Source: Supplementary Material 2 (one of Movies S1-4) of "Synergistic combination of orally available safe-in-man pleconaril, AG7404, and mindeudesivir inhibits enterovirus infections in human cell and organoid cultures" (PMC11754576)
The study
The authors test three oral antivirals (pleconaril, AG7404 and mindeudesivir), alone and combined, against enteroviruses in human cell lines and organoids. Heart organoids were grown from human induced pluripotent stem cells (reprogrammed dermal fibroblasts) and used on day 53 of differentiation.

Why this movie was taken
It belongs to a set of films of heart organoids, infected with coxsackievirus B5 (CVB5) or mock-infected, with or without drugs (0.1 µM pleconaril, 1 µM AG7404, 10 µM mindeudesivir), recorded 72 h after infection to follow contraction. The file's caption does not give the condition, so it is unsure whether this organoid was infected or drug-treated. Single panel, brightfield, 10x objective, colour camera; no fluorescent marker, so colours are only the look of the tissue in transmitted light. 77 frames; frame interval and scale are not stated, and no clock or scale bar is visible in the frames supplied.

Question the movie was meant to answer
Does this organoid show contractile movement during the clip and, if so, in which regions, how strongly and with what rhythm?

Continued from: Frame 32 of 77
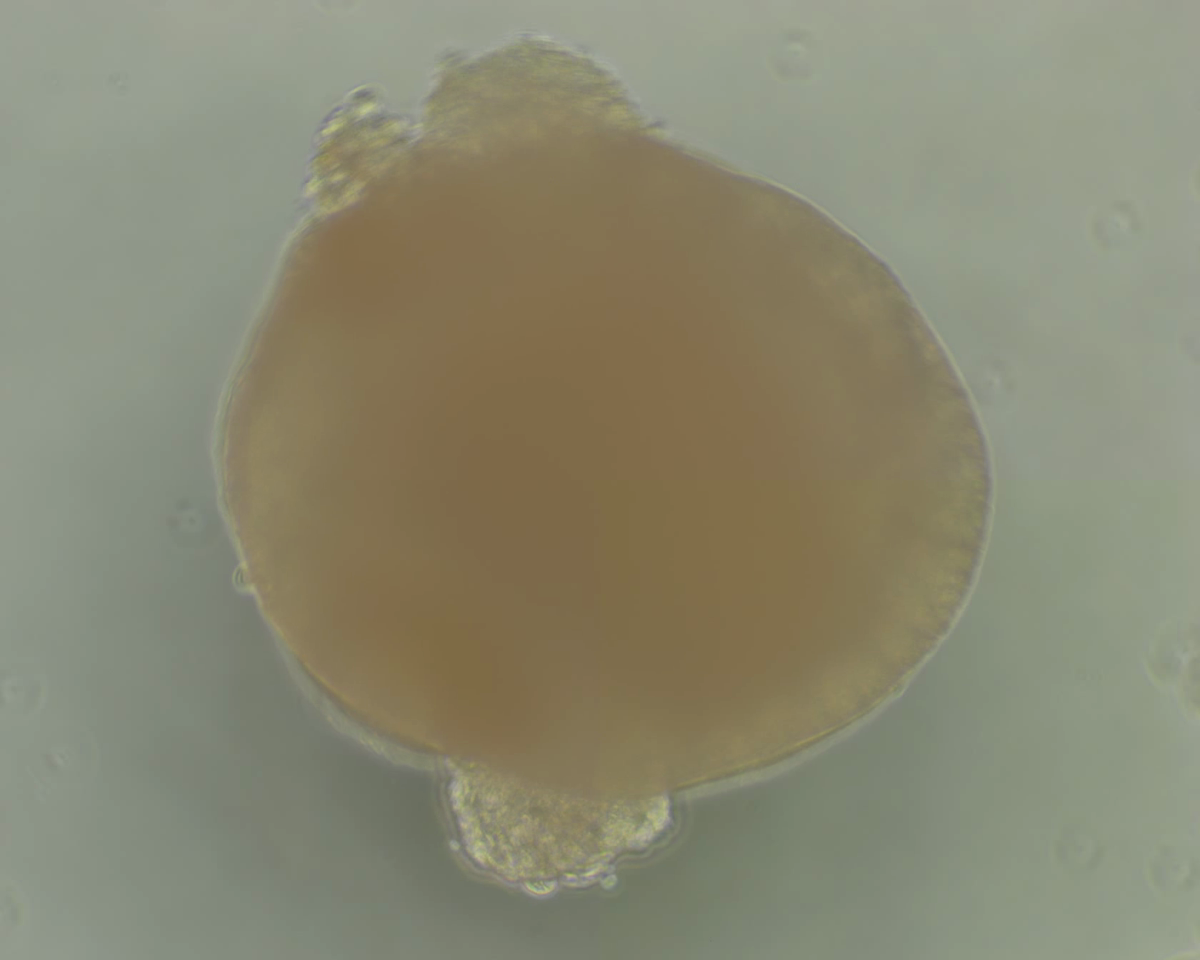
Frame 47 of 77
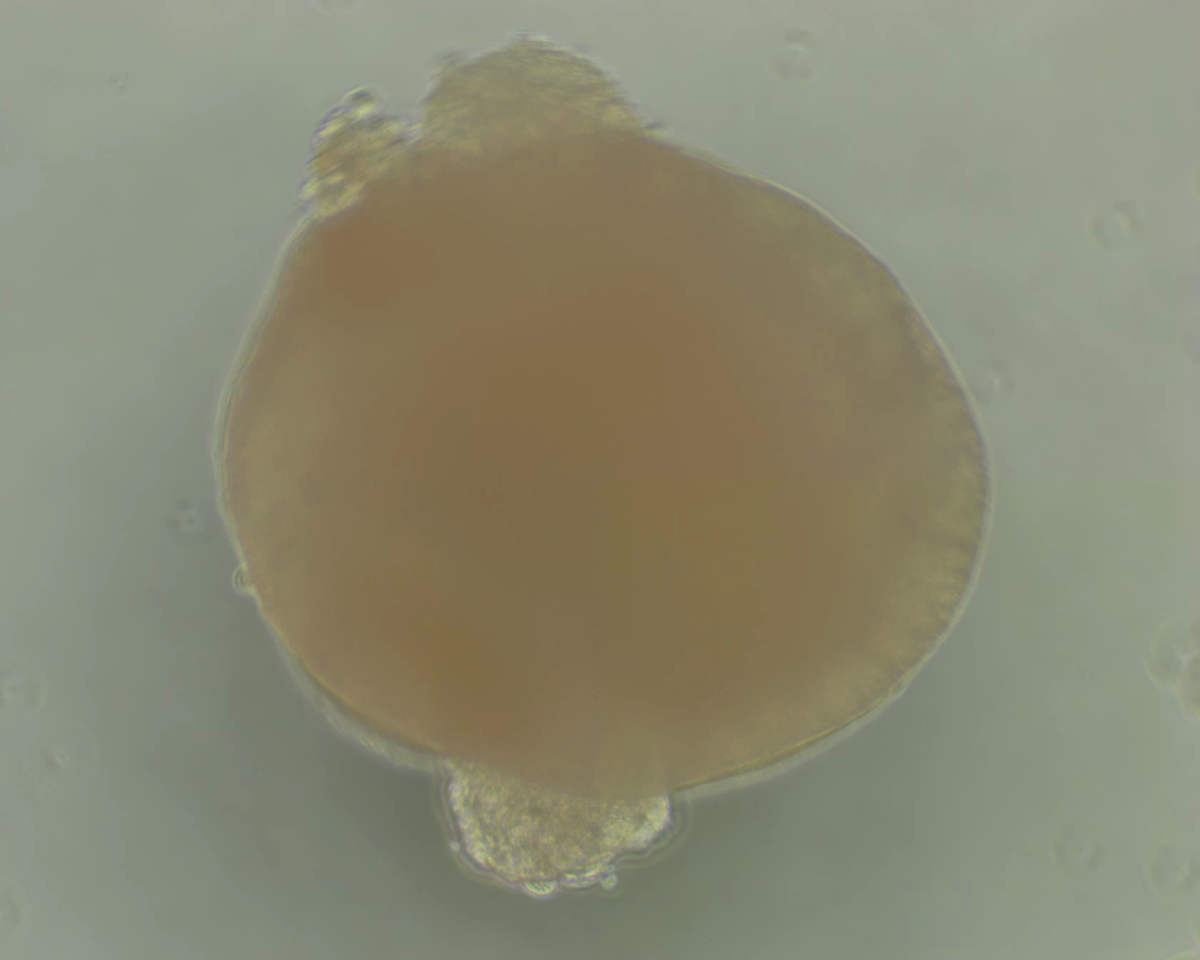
The organoid makes two more beats, with strokes at frames 38 and 45, with the same pattern and the same strength, so excitation, calcium cycling and energy supply show no sign of failing over this interval. Frames 32 and 47 catch almost the same posture, early in relaxation, with the flank flattened beside the paired lobes and its equator pushed out about two percent of body width.

The tissue peaks at frame 39, relaxes mainly through 40 and 41 and rests through 44. The lobes begin to move at 45, and at 46 the lobes, the equator and the flattening of the flank between them all come close to their peak. The lobes and the equator lead and the flank between them follows by about a third of a frame or less, so the whole tissue takes part in one nearly synchronous stroke. The small lag could come from a spreading wave or from uneven stiffness. The lobes smear again at 47 as they swing back.

The stroke at 45 falls where a rhythm of about 7.4 frames predicts. Such regularity suggests one dominant pacemaker, perhaps paced by the funny current and calcium leak, and the stereotyped stroke argues against competing foci. It does not exclude infection.

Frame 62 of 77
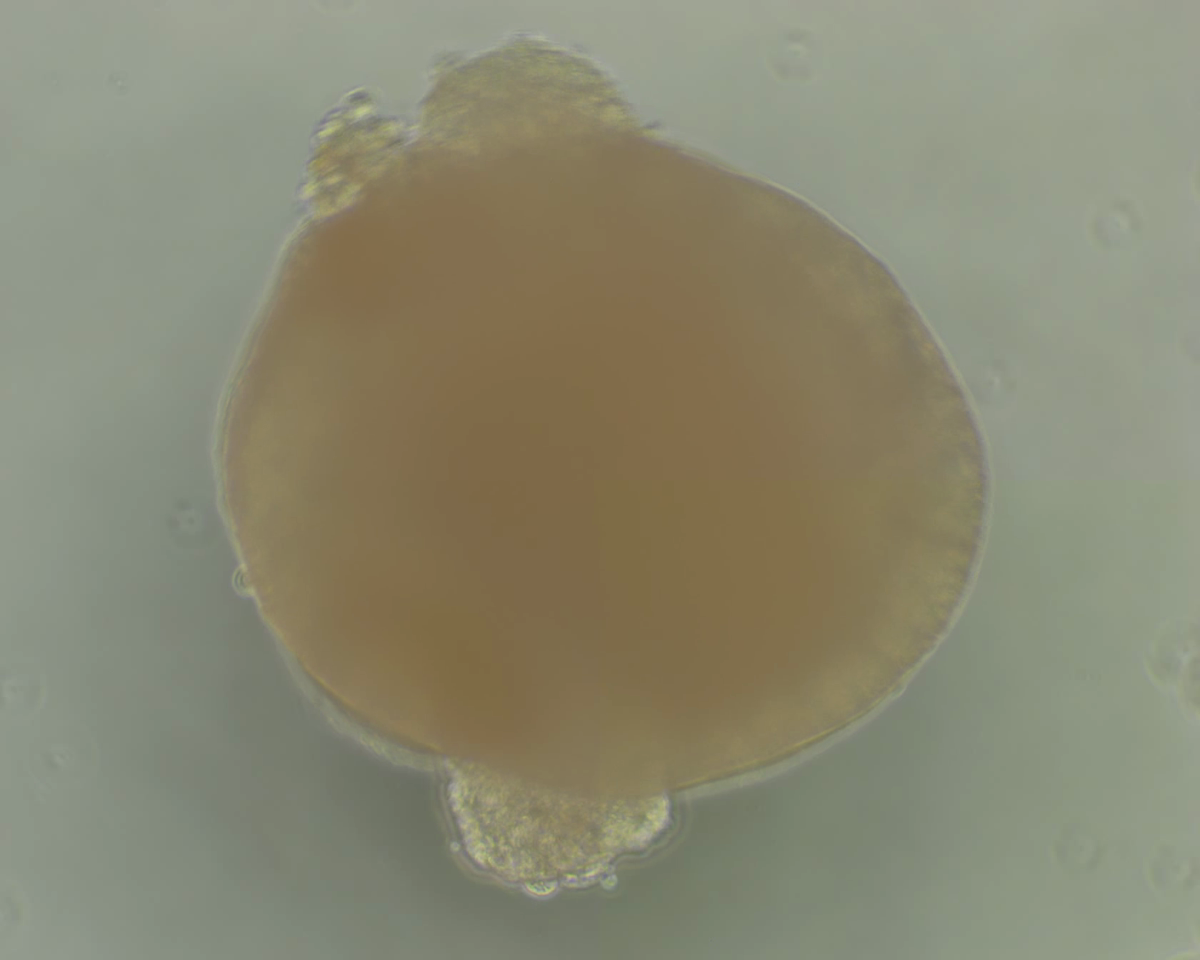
The organoid keeps beating at the same rhythm and strength, so its pacemaker and calcium cycling show no sign of tiring. Strokes come at frames 53 and 60, the latter 15 frames after the one at 45, as expected for two beats of about 7.4 to 7.5 frames. Between rest and peak, body width still changes by about two percent.

Frames 55 and 62 catch two successive beats relaxing from the same displaced posture. Their strengths agree within about two percent once the small difference in timing is allowed for. That argues against alternans, where weak and strong calcium releases alternate. Relaxation is nearly complete by 57 and rest lasts through 59. At 60 the lobes smear toward the broad flank, and at 61 they are sharp and furthest displaced, which marks the turning point of the beat; they smear again at 62 as the tissue relaxes and rocks back.

The lobes and border show no new shedding or lysis, but infection remains undecided.

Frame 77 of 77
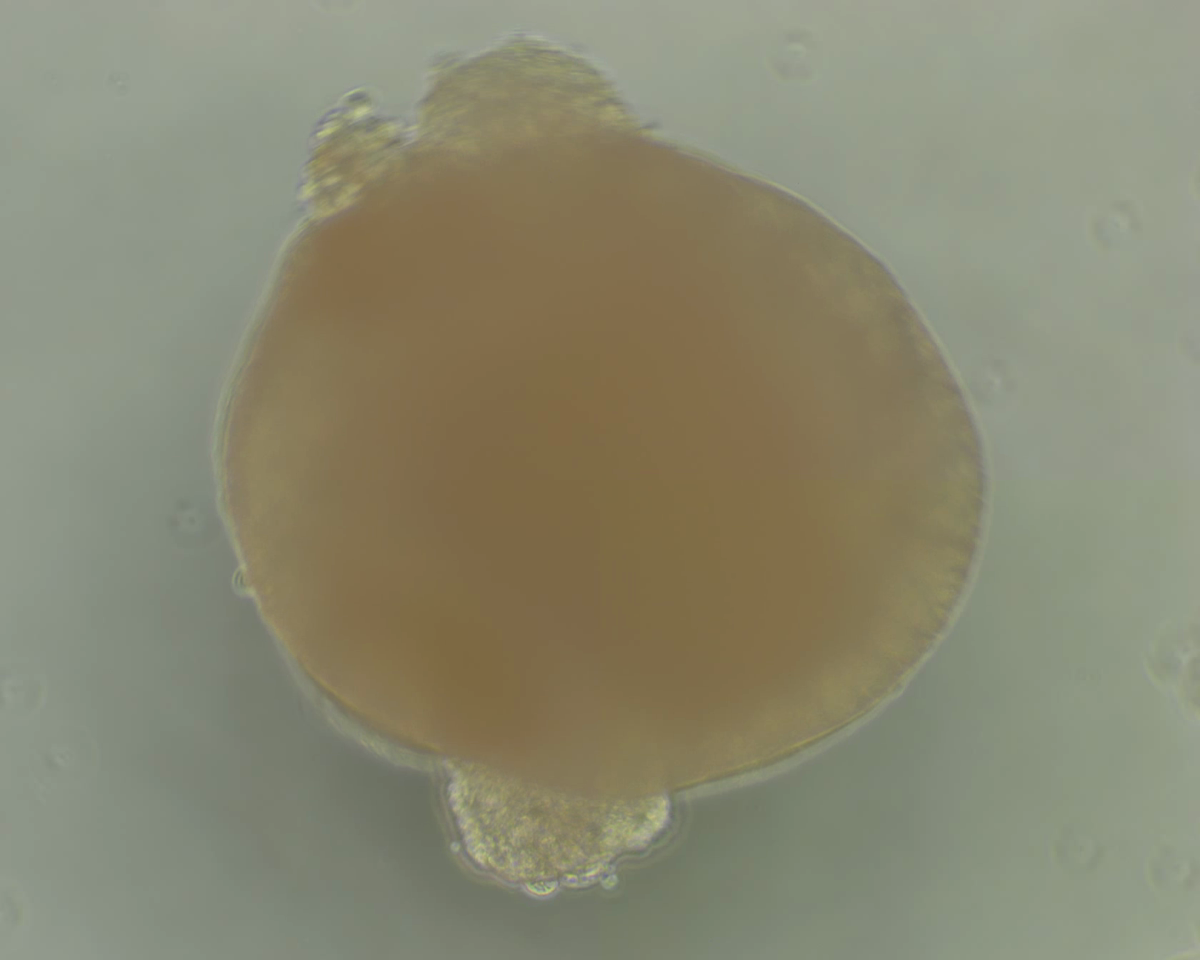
The organoid ends the clip still beating with the same rhythm and strength, so its pacemaker, conduction path and contractile machinery are working. One beat strokes at frame 68 and relaxes through 70; the tissue rests from about 71 to 74, strokes at 75, 15 frames after the stroke at 60, and is furthest displaced at 76. By 77 it is recoiling to nearly the posture of frame 62. Shortening takes about one frame and relaxation about two, fitting rapid calcium release and slower removal.

The similar postures at 32, 47, 62 and 77 sample alternate beats, because 15 frames span two. The beats between them, including the one at 68, reach the same strength within about two percent, so the tissue shows no alternans.

Visible motion is strongest in the paired lobes (about three percent of body width), a little less at the equator of the broad flank (about two) and weak at the far pole, around which the organoid rocks. The map of motion therefore mixes contraction with turning and does not locate the muscle. This organoid retains regular contraction, whether uninfected, drug-protected or infected but still functional.

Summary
This heart organoid works as a self-paced, mechanically coupled tissue. Probably, pacemaker-like cardiomyocytes fire, gap junctions spread excitation, calcium release shortens sarcomeres, and calcium clearance with elastic recoil restores the resting shape. The clip opens at the end of a contraction, and frames 3 and 4 show relaxation. The tissue rests at frames 6 and 7, then contracts near frames 8, 15–16, 23, 30–31, 38, 45, 53, 60, 68 and 75. Each beat does two things at once. The organoid rocks by about one and a half degrees around the single-lobe pole, which sweeps the paired lobes toward the broad flank and slides the opposite border toward the lobes. It also changes shape: its equator widens by nearly two percent, and the flank beside the lobes flattens. Shortening takes about one frame and relaxation about two; the tissue is displaced for about three and a half frames and near rest for about four. No weakening, shedding or lysis is visible. Times in seconds are unknown.

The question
Yes, the organoid contracts repeatedly. Movement is strongest in the paired lobes (about three percent of body width), a little less at the equator of the broad flank (about two) and weak at the far pole (less than half a percent). Ten strokes come every 7.4 frames on average, varying by no more than about a fifth of a frame, without dropped beats. Beat strength stays within about two percent, with no decline and no alternation of strong and weak beats. The answer is clear for presence, rhythm and outward strength. It is partial for region, because the body is opaque and much of the lobes' movement is rocking, so the moving parts need not be the contracting ones. Beats per minute, infection and drug effect are not answered.

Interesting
First, rocking explains most of the outline's movement, and the weak motion of the far pole is partly that of a pivot. The visible area of the body grows by about one percent at each peak, which simple in-plane shrinkage cannot give; fibres may shorten along the line of sight, or an uneven body may show a broader face as it turns. I am confident of the rocking and unsure of its cause. Filming from two angles, with calcium imaging and troponin staining in cleared tissue, would separate them.

Second, the paired lobes and equator move slightly ahead of the flank between them, by about a third of a frame or less. A spreading wave or uneven stiffness could cause this. The lag is consistent across beats, but below the frame interval, so the order needs fast voltage or calcium imaging.

Third, of the other three organoids in this set, two beat regularly, about every 6.3 and 7.3 frames. The outline of the third shows no repeated movement, and loose rounded cells surround it. It looks like tissue damaged by infection, but this is a guess because the conditions are not stated. The present organoid resembles the beating ones in function. Its granular lobes keep their form through every jerk, so they are firmly attached; whether they are proliferating stroma or dying cells is open. Staining for Ki-67, vimentin, cleaved caspase-3 and viral capsid protein, compared with mock-infected organoids, would distinguish them.

